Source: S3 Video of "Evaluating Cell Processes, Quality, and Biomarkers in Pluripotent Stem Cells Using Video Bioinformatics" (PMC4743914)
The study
The authors build software (StemCellQC) that outlines human embryonic stem cell (hESC) colonies in label-free time-lapse videos and measures their shape, brightness and movement. They compare colonies that experts sorted as healthy, unhealthy or dying, from cultures in plain medium or with sidestream cigarette smoke solution.

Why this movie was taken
It is the example of a colony from the healthy group, with the software's segmentation drawn on it. H9 hESC on Matrigel in mTeSR medium, plated 24 h before imaging; 10x phase contrast in a BioStation CT incubator microscope, no stain or label. Single panel, grey image; the white line is the computed colony outline, not a marker. Whether this colony was in plain medium or smoke is not stated. Recordings in the study lasted about 48 h (about 410 frames, so roughly 7 min apart); the exact timing of this file is not given, and no clock or scale bar is evident in the frames seen.

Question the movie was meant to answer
How do the size, outline and position of one colony change over the recording, and does the outline follow its edge?

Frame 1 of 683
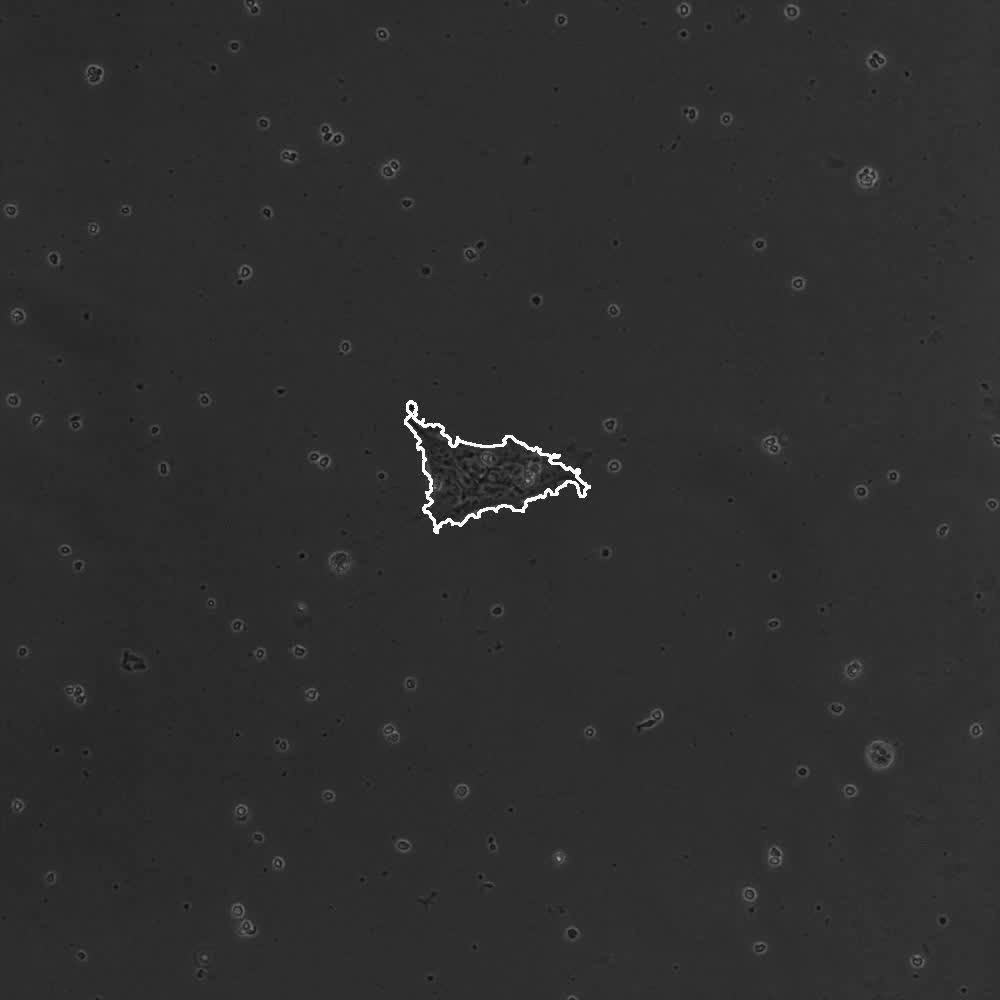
A human embryonic stem cell colony is a small epithelial sheet: in other work, E-cadherin junctions join its cells, integrins grip the laminin-rich Matrigel, and FGF2 and TGF-beta family signals from mTeSR sustain pluripotency. It grows by cell division, while actin-driven protrusion at the rim and myosin pulling across the sheet set its shape and move it. The experiment asks whether area, outline and displacement, measured without labels, can report how well that balance of growth, adhesion and survival holds.

A day after plating, this colony has attached and spread. Its cells lie thin and tightly packed, giving a dark, finely textured interior, and only a few rounded, refractile cells sit in or on it; these could be mitotic or dying, which one frame cannot settle. The colony is drawn out to three corners with partly concave sides between them, probably because the corners are anchored while contractile tension pulls the free edges inward. Scattered round bodies around it are probably dead or unattached cells and fragments from plating; isolated hESC are known to survive poorly. The computed outline mostly follows the rim, but it loops around a small round body at one tip and seems to miss thin protrusions near the tapered end.

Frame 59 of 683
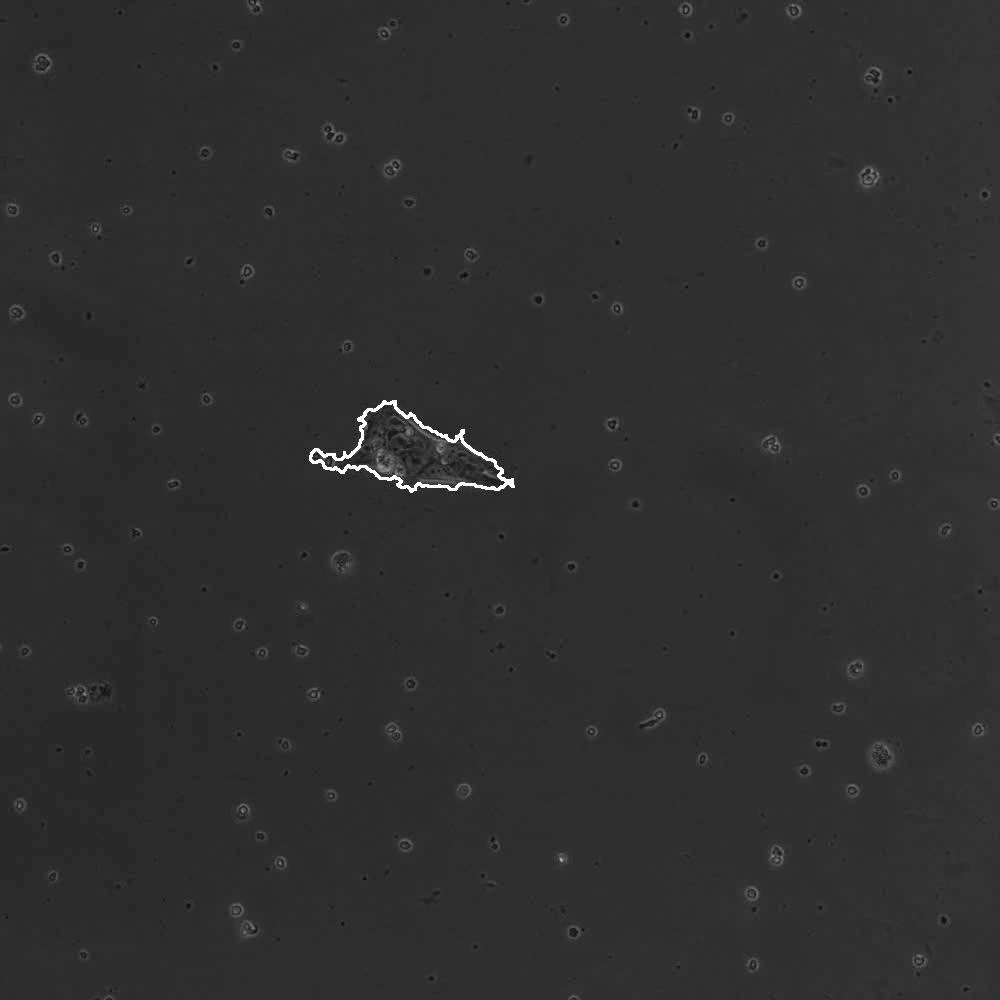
The colony is crawling as one cohesive unit rather than expanding. Most surrounding round bodies stay put, so its displacement is real. It moves by extension followed by release: the lower corner retracts while the front reaches forward, stretching the triangle into a spindle; that end then holds while the opposite end pulls in sharply, leaving a shorter, blockier sheet; finally a narrow new protrusion grows from the front. Probably Rac/Arp2/3-driven actin protrusion builds new integrin adhesions ahead, and myosin tension then detaches the rear, with E-cadherin keeping the cells together. This fits the earlier idea of anchored corners under tension.

The footprint is no larger, and perhaps slightly smaller; the interior is brighter, with more refractile cells, so the sheet has probably thickened by contracting. Division could be hidden by this, and mitosis versus death remains unresolved.

The new protrusion has reached a stationary pair of round bodies, which the outline now includes, exaggerating the colony's reach.

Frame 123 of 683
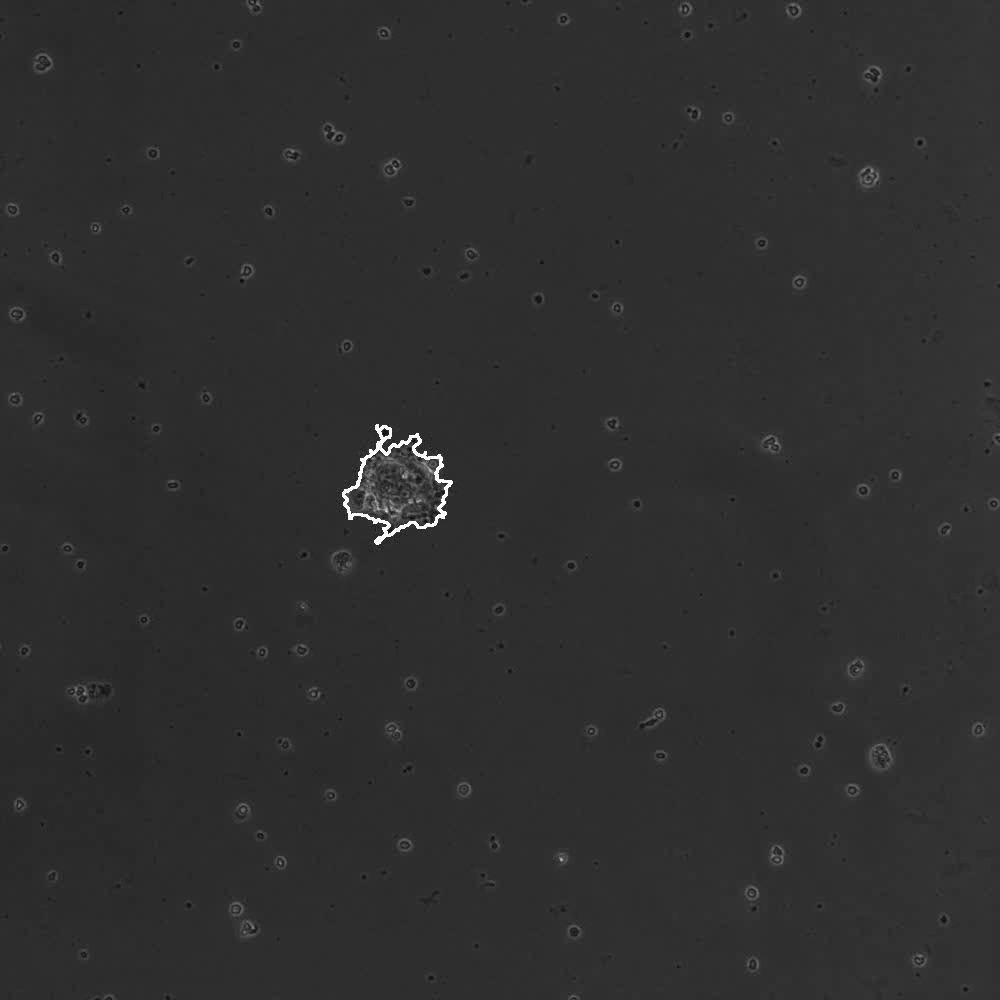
The colony spends this interval in a tug-of-war between several protruding corners, then lets go and contracts into a compact disc. The narrow front first overruns the pair of round bodies it had reached: one, then the other, leaves its fixed place and rides inward on the sheet, so the rim can haul loose bodies off the matrix. That front does not become a dominant leading edge: a second spike extends, then further corners form, leaving a four-cornered sheet with concave sides, as expected if competing adhesions resist myosin tension. Most corners then retract, leaving one long tail at the trailing end; once this releases, the whole sheet rounds up quickly. Losing its anchors probably lets cortical tension and E-cadherin adhesion minimise the free edge.

Rounding costs more than a third of the maximum footprint, and the interior becomes much brighter and more granular, so thickening is more likely than mass cell loss. Net displacement is small; polarity, rather than motility, seems lost. Short projections around most of the rim by the end suggest renewed, undirected probing of the matrix, although the jagged outline may include debris. Brief compaction and early detachment both remain possible; respreading would favour the former.

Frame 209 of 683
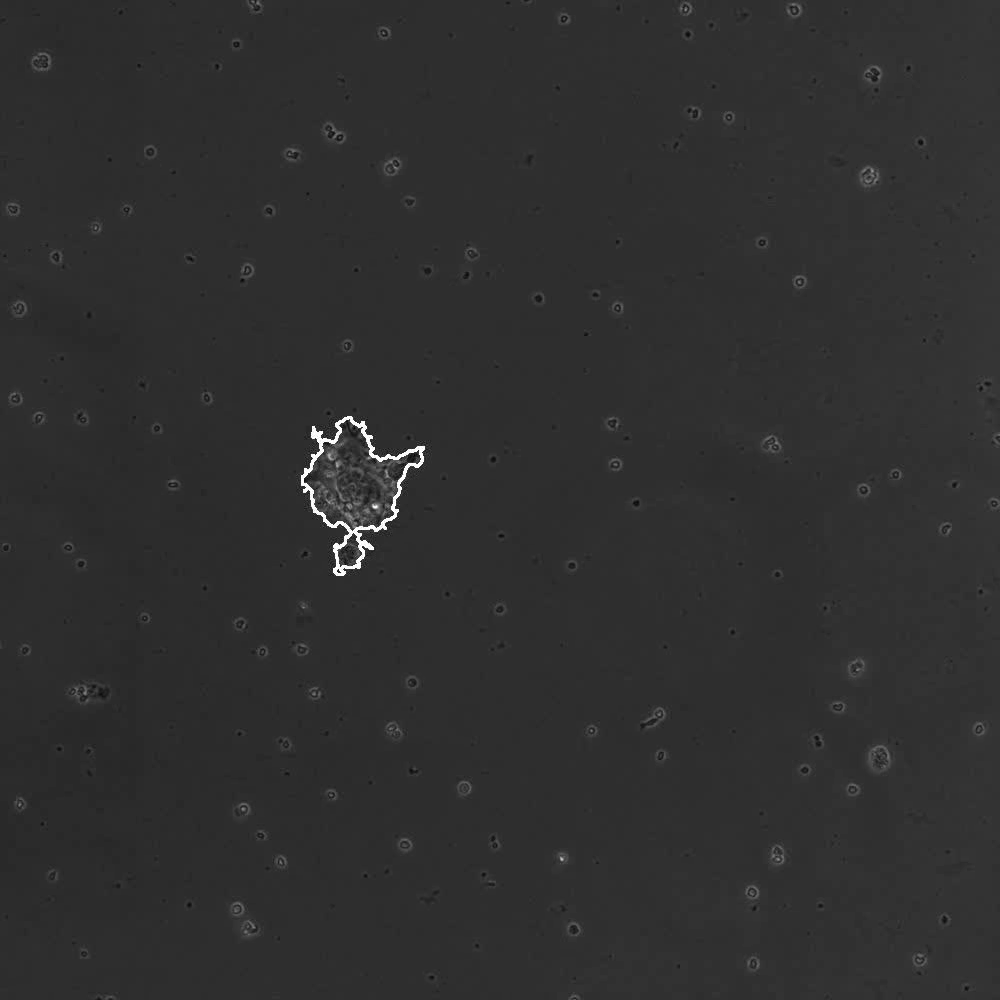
The colony respreads, showing that the earlier rounding was reversible compaction rather than early detachment. It flattens into a triangle with one long tip, its interior darkening as the sheet thins. That tip then retracts, and the colony becomes a spindle along a new axis before rounding up again, as expected if adhesions form and fail under continuing myosin tension.

From this second compact state, the colony regains direction. A spike reaches out on one side, and the main sheet advances about as far as the spike's former tip, while a corner opposite stays nearly fixed and is drawn into a trailing tail. Front adhesions probably carry traction while the rear ones release slowly.

The neighbouring round cell cluster, previously separate, has shifted toward the colony while other bodies stayed put, so contact and pulling are likely. The outline now includes it, which inflates colony area without growth; fusion is not yet shown. A newly bright refractile spot could be a mitotic or dying cell.

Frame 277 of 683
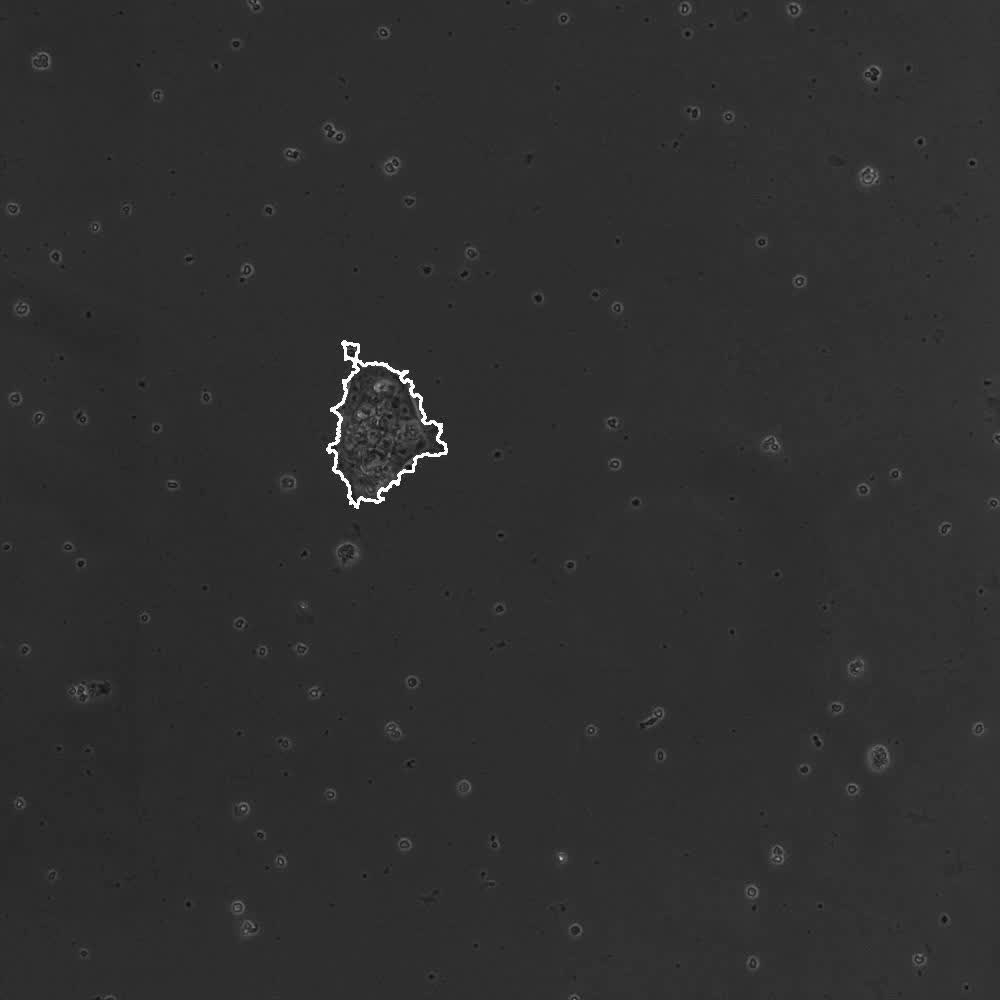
The colony touches the neighbouring cell cluster, fails to merge with it, then reverses and crawls away. It first compacts and shifts against the cluster, then sends out spikes in several directions at once, one still bridging to the cluster. That bridge breaks and the cluster stays rounded where it was, so contact was transient and the earlier possibility of fusion is not supported. Weak cadherin contacts would probably fail like this under myosin tension.

The colony's own rim also breaks and heals. The long-lived spike on the side away from the cluster snaps, leaving the dark, spindle-shaped cell or fragment at its tip alone on the matrix; the sheet soon reaches out, rejoins it and draws it back into the rim. A retracting corner on another side sheds a round body, which then stays fixed outside.

The sheet then spreads into a broader oval with a smoother, more convex rim. Its footprint ends roughly a quarter larger than the main sheet's before, with a darker interior, so flattening explains much of the gain; division may contribute but is not resolved. The bright refractile spot disappears, compatible with a mitotic cell flattening or a dead one leaving. The outline's front loop encloses a stationary body, overstating the advance.

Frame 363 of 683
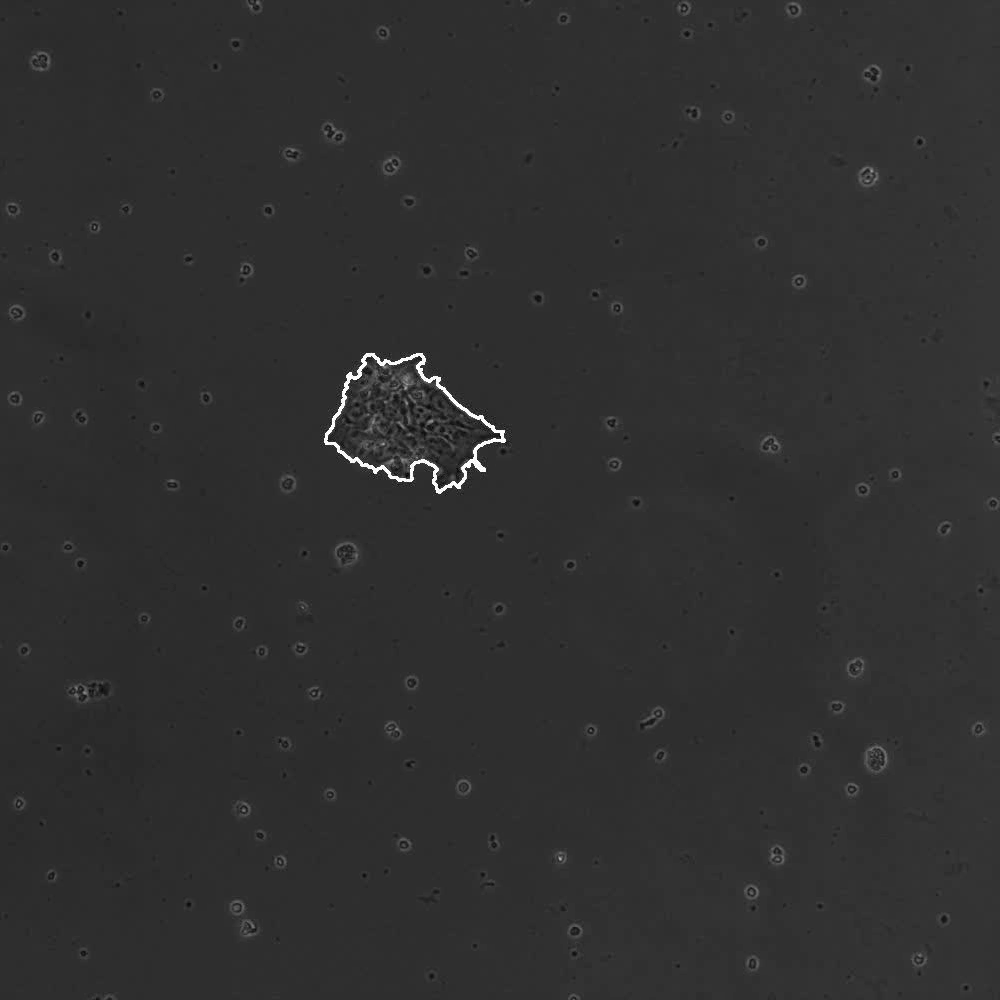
The colony spreads more than it travels, and reorients its long axis. It first stretches obliquely, with its lower end bridging once more to the neighbouring cluster; the bridge lasts briefly, then pulls back and leaves the cluster in place, so renewed contact still gives no fusion. The sheet shortens into a compact polygon, then partly slips back, so the earlier movement away from the cluster is not sustained. One side then sends out a narrow spike, and the sheet broadens behind it while corners pull on opposite sides. A second, thinner process reaches toward the cluster, stops short of it and is lost. The star-shaped sheet finally withdraws its opposing spikes, leaving a wedge with one pointed end. Probably one set of integrin adhesions wins the traction contest while myosin breaks the weaker ones.

The footprint ends roughly a third larger, and individual cells show as darker, elongated shapes. Flattening therefore contributes, but the sheet now exceeds its earlier spread states, making added cells from division more plausible, though no division is resolved. The smoother rim was temporary. The outline follows most of the sheet, but its thin tail and a loop around a debris-like body briefly exaggerate perimeter more than area, and it takes in the cluster while the bridge lasts.

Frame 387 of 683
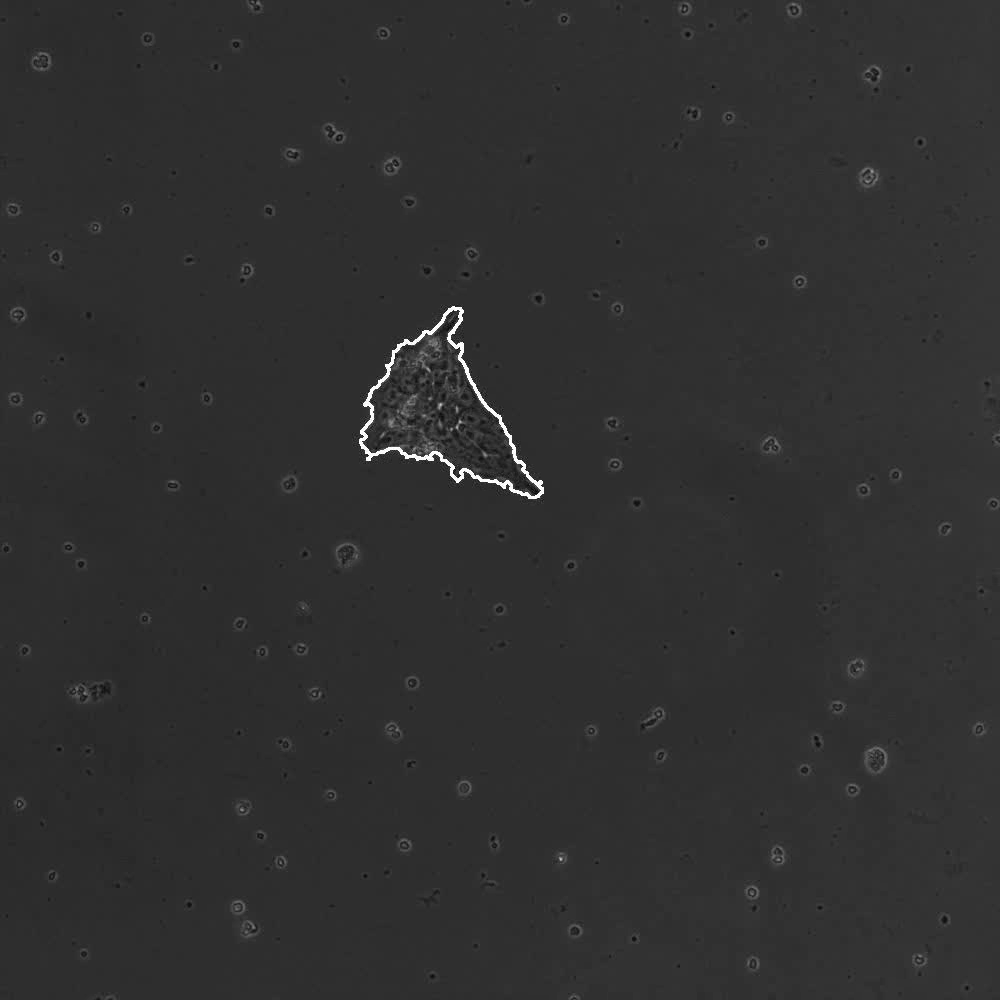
The colony moves away from its old trailing side by pulling against several anchors and then releasing two of them. The earlier pointed end does not stay a single winner: it broadens and turns into a long lower tip, while a second spike grows on the upper rim. The opposite side first blunts, then throws out two corners with a concave edge between them, the shape expected of a contractile sheet held at discrete adhesions. Both corners withdraw late and quickly, and that edge becomes rounder, probably because myosin tension exceeded the local integrin grip. The two remaining tips lengthen slightly, leaving a narrow triangle shifted modestly toward the longer-lived front.

The tips are dark and thin, while the brighter, probably thicker cells lie on the released side, so spreading and contraction differ across the sheet. Bright slits between interior cells may mark strained or rounded borders. The footprint grows only slightly, so this is mainly remodelling; no division is resolved. The outline follows the edge well here.

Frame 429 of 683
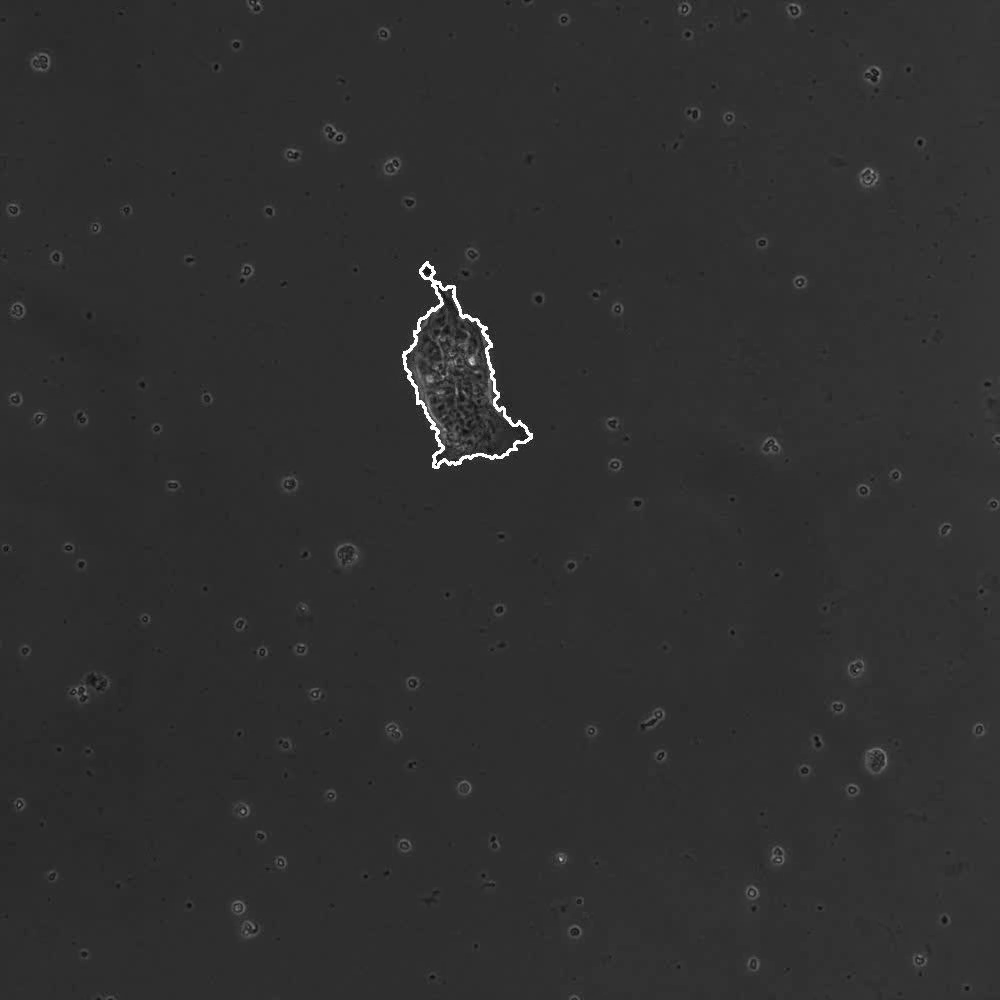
The colony gives up its wide, three-cornered stance and re-polarises along a single axis, reversing the earlier shift toward its lower tip. The old trailing corner first sharpens again between concave edges, then collapses, turning the triangle into a spindle. The lower tip holds as a tail, briefly splays, and is drawn in quickly, while the opposite end keeps a spike that shortens and re-extends. Probably myosin tension peels off the weakest integrin adhesions in turn, and each release lets the cohesive sheet slide toward those still holding; two new lower corners then take up the load.

The sheet shifts upward against stationary debris, but its footprint falls by roughly a fifth and its interior brightens slightly. More than half of the area gained since the sheet left the cluster is lost again, so that part was reversible spreading rather than growth. A refractile cell brightens inside the sheet, mitotic or dying.

The outline's loop beyond the spike encloses a stationary body, overstating reach; its tangle at the splayed tail inflated perimeter.

